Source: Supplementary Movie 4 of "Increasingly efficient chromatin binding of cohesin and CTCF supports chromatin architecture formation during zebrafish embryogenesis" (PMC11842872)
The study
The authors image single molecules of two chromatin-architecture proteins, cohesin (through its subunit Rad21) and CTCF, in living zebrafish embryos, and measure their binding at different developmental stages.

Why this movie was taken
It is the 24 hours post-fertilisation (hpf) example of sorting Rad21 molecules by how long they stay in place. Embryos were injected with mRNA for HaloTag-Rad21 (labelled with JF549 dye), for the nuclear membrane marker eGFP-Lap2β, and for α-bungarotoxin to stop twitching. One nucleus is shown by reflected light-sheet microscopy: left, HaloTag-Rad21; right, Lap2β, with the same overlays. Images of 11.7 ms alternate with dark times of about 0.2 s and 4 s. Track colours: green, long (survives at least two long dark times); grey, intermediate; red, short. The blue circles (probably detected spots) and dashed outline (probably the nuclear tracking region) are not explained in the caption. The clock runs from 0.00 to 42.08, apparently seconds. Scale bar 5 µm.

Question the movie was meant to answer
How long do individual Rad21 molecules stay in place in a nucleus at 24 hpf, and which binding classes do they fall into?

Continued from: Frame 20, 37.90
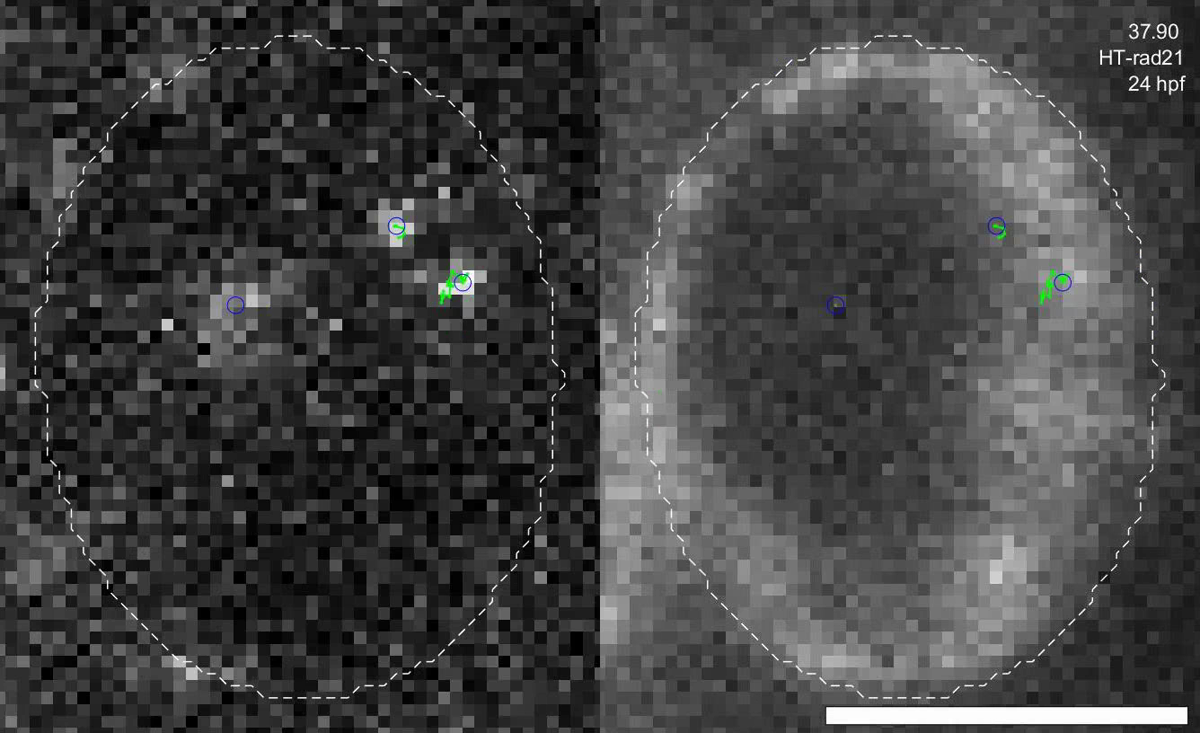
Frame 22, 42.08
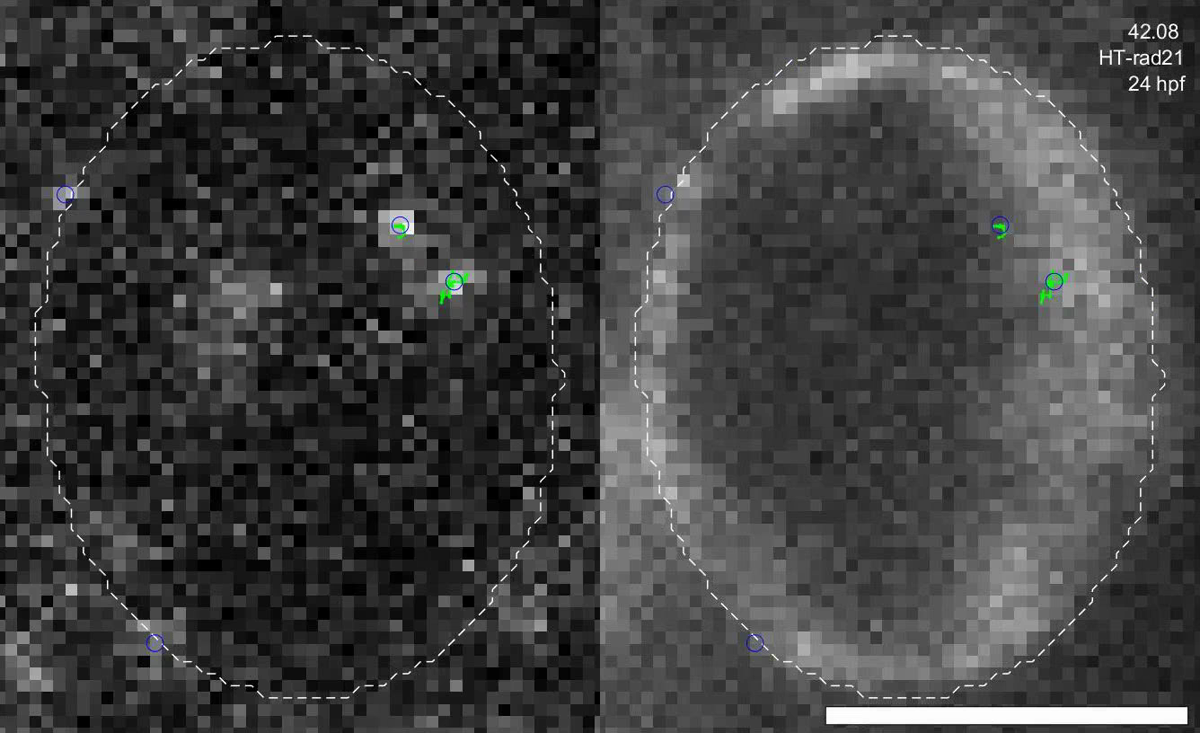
Stable cohesin outlasts the recording: two long-class Rad21 molecules survive another long dark interval and are still bound at 42.08. They lie only about 0.05 and 0.1 µm from their 37.90 positions, so their chromatin sites remain confined. One has been detected in every exposure for about 42 s, the other for about 12.8 s on its newer track. The movie ends before either lets go, so both values are lower limits. Since the start, both have shifted about 0.2–0.3 µm toward the same side, and the Lap2β envelope has shifted by a similar amount in that direction. Most of this slow travel is therefore the nucleus or embryo moving, not cohesin moving along chromatin.

The interior-haze molecule was detected again at 41.89, about 0.15 µm away and linked across the dark interval as intermediate-class, then missed at 42.08 while the haze remained. This fits bound Rad21 near the detection limit better than a brief contact, though its identity stays uncertain.

Two faint detections at the nuclear boundary cannot be classified without later frames. With Lap2β still outlining an intact envelope, this interphase nucleus shows cohesin binding from fractions of a second to tens of seconds, but not the full length of its stable binding.

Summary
Cohesin binds chromatin in this interphase nucleus on very different timescales. Known from other systems, NIPBL supports loading and loop extrusion, CTCF can halt cohesin, WAPL limits its residence to minutes, and a protected pool stays for hours [PMC7054000]. This movie shows persistence, not those activities.

Seven long-class Rad21 molecules were in place by 4.19, and all passed two long dark intervals. Shorter signals came and went around them: five short-class tracks, each lasting about 0.2 s. Two stable molecules were lost between 12.76 and 20.94, both across dark intervals, so release or loss of focus is likely. Three more tracks stopped together at 25.33: at one site the spot was still there and tracking resumed at 29.32, while two went dark, which favours bleaching. The molecule beside the envelope disappeared at 37.90, and two original sites were still occupied at 42.08. Surviving molecules moved only tenths of a micrometre, as expected for chromatin-bound protein. Lap2β kept outlining an intact envelope throughout.

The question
The movie answers this partly. The long class is clear: tracks last from over 8 s to the whole movie. One molecule near the nuclear edge is detected in every exposure for 42 s, and another, beside the envelope, for 37.7 s before vanishing.

The shorter classes are less secure. Of five short-class tracks (three at 4.19–4.39, one at 8.38–8.58, one at 33.51–33.71), three lie on the outer flank of the Lap2β rim and may not be on chromatin. All three intermediate-class tracks, each surviving one long dark interval, sit in diffuse signal: one near the edge (16.95–21.14) and two in the interior haze (20.94–25.13 and 37.90–41.89).

True residence times stay unknown, because bleaching, missed detections and the movie's end cut tracks short. One nucleus with a few labelled molecules cannot give reliable class fractions, nor tell loop-extruding from cohesive complexes. Some injected Rad21 may also lack partners: in mouse ES cells even mild overexpression leaves most Rad21 diffusing freely [PMC5446243].

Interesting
First, the envelope itself shifts about 0.1 µm by 20.94 and about 0.25 µm by the end, and the two molecules still bound at 42.08 have moved 0.2–0.3 µm in the same direction. Their net travel is therefore mostly movement of the nucleus or embryo, on top of independent jitter. Confidence is moderate. Subtracting envelope motion, or tracking labelled histones alongside, would isolate chromatin motion.

Second, one site lost its track at 12.57 and 25.33, yet held long-class signal again each time, within about 0.35 µm over 42 s. At 25.33 the spot stayed visible, so one molecule detected intermittently is likely; at 12.57 no clear spot was seen, so repeated loading at a preferred site remains possible. Its 42 s of occupancy was recorded as three shorter tracks. Fixed-nucleus blinking controls and two-colour sparse Halo labelling would test this.

Third, an interior haze stands out from about 8 s to 42.08 and yields unmarked, intermediate- and long-class detections. It could be a local cohesin-rich region or simply out-of-focus molecules, and it shows how class can depend on detection. Confidence is low. Fast z-stacks, with DNA and nucleolar markers and a HaloTag-NLS control, would help decide.

